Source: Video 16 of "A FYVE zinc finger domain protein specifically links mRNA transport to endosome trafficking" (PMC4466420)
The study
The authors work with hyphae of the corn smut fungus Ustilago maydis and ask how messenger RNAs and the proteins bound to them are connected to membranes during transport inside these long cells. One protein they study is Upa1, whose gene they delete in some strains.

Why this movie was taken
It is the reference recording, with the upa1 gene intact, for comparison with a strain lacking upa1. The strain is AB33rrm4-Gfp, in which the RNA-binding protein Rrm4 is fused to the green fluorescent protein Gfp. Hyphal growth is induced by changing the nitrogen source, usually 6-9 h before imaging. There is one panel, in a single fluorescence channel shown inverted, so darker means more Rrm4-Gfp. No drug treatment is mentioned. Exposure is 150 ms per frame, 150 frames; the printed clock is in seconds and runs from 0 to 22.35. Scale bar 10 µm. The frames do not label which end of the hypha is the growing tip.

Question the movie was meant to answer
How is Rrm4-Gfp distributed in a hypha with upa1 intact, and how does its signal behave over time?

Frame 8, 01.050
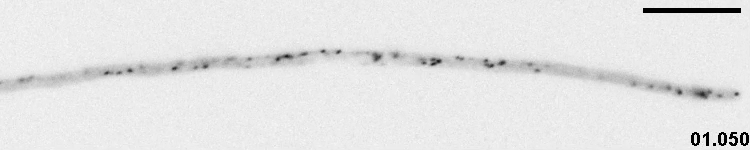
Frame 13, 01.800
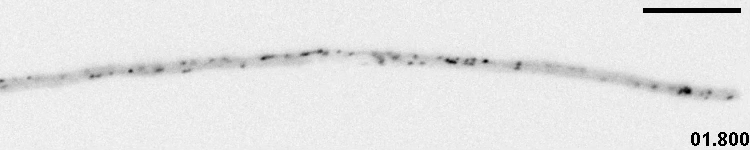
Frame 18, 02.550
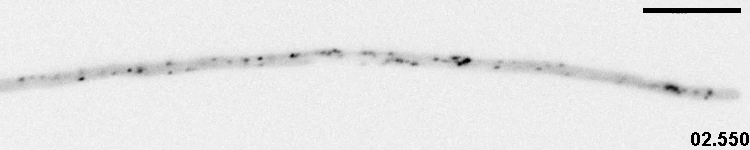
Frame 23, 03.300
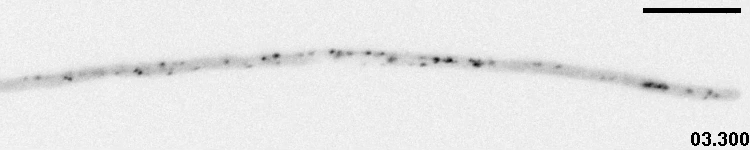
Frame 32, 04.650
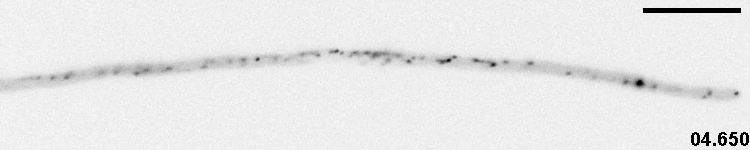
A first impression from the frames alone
Rrm4-Gfp carriers travel as one long-lived convoy for tens of micrometres. Seen: a tight terminal cluster moves inward from about 0.6 s. It covers about 23 µm between 2.55 and 14.1 s at roughly 2 µm/s on average, repeatedly compacting, stretching into several peaks and re-compacting while oncoming puncta cross it. It is still the most intense object at 16 s. Inference: carriers paced independently should spread apart over 10 s, and repeated re-bunching suggests weak cohesion, a shared track, or leaders that stall so followers catch up. If the visible end is the growing tip (not shown), the convoy also goes well beyond the stretch near the tip where other work assigns inward transport mainly to dynein. A motor or track hand-over may then have happened without breaking up the group. Chance overlap and simultaneous release remain possible.

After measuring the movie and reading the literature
A cluster of RNA carriers travels, then scatters
In one smut-fungus filament, one bright packet with the RNA-carrier signal of several ordinary carriers ran about 30 micrometres inward from the visible cell end in about 17 seconds, then slowed and broke into separate carriers; joint release from the end may be enough to explain it.

First, what cannot be settled: whether the packet's members are linked. That needs members followed singly, a membrane marker and many hyphae; this is one packet in one hypha, one colour.

Rrm4-Gfp rides on endosomes that shuttle along microtubules. The first reader saw an intense spot leave the visible end and stay together. The pixels agree. A single dark line runs inward about 30 µm in 17 s, averaging 2.0 µm/s through most of the run, the ordinary speed of Rrm4 signals in the paper. Most local excess signal stayed within 0.9-1.7 µm in all 11 frames sampled, then spread to 4 µm. Its core held roughly four to ten single-carrier medians, although clipping and passers inflate or blunt this, the brightest other carrier overlaps the minimum, and in 15 of 113 frames another place was brighter. It slowed below 1 µm/s and frayed, some puncta continuing inward and at least two heading back out. By eye it swept up two stalled spots and left others.

Is it chance? Simulated independent carriers at similar density never matched its persistence (0 of 70; 0 of 80). Does it need cohesion? Not clearly. Six to eight carriers released together matched in 7 of 40 runs each when speeds were similar and reversals few, 4 of 40 with more reversals, but only 1 of 40 each with the full measured speed spread and 0 of 40 with rapidly changing speeds. A separate bootstrap disfavours six free runners (at most about 6%) but permits two or three. Joint release on a shared bundle is therefore my preferred account; linked endosomes or a large compartment remain possible.

It does not repeat. Using the same score, 0 of 3 interpretable movies reach it, and the looser groups I first took for repeats fall inside the independent range. A claim about endosome traffic in general would go beyond one event. The reader's motor hand-over idea is untestable here, and the group eventually breaks up near a dim, probably nuclear zone.

The paper prints this track: Figure 5E shows the thick diagonal and its fraying, without comment in the passages read. Its other kymographs show strong Rrm4 lines that are also strong for membrane markers. Reviews describe endosomes on antipolar bundles and lattice models in which clusters may or may not form; long unidirectional Rrm4 runs are already measured. What remains is a clear, measured instance of grouped transport: real, modestly interesting, and not yet evidence of a mechanism.

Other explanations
(1) Cohesion: tethered endosome cluster, or one large Rrm4-rich compartment that later separates (~25%). For: persistent core, abrupt dispersal; displacement bootstrap gives six free runners staying within 3 µm P=0.0005-0.056, or at most 0.002 counting stops and reversals. Against: the same bootstrap gives 0.05-0.39 for three and 0.26-0.66 for two continuing runners; joint-release simulations can match; peaks resolve and members drop off; 0 of 3 other movies repeat it. The decisive tests (following members singly, membrane marker, many hyphae) cannot be run on this one-colour movie. (2) Chance overlap with replacement by passers (~8%): 0 of 150 independent simulations matched (70 in a check), but they assume uniform density and the event was hand-picked. (3) Traffic exclusion or pulses on a lane (~7%): compatible with group slowing; untested. (4) Imaging/display artefact: rejected; clipping affects brightness, not the path. Motor hand-over without break-up: not testable (no motor imaged, end not labelled) and the group does break up, beside a dim, presumably nuclear, zone at x≈310-370.

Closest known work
Nearest: PMC4466420 (opened, passages and figures): same track printed in Fig. 5E, undiscussed; what is left as new is only its description and measurement as a persistent packet with break-up, n=1. PMC5476193 (opened, passages): reviews models in which hopping/turning prevents endosome clusters, and lists a 'pulsing states' exclusion model (Lin 2011, not opened): theory, not an observed moving packet. PMC4148197 (opened, passages): endosomes on antipolar bundles, dynein loading at plus ends, direction change by hopping; no moving packets in passages read. PMC9249222 (opened, passages): measures prominent Rrm4 signals running >20 µm without reversal, so such long runs are known; groups not discussed there. PMC5415202 (opened, passages): shuttling kymographs, no packets found. PMC4895713 (opened, passages): endosome ~187 nm, two bundles of three microtubules. PMC3183019 requested, unavailable. PMC4674899: search opening only.

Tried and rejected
Following members singly: automatic tracks fragment inside the packet. Pair-separation growth: too few clean co-directional pairs. Gaussian-speed ranges: outcome depends on assumed speed memory. Displacement bootstrap: small long-lag sets (64, 20, 9 segments). Exact membership by brightness: spoiled by clipping and passers. Repeats in other movies: first read as weaker repeats, withdrawn after the null in a check. Video 18 score: background. Sweep-up of stalled spots: two examples by eye, not tested against chance.

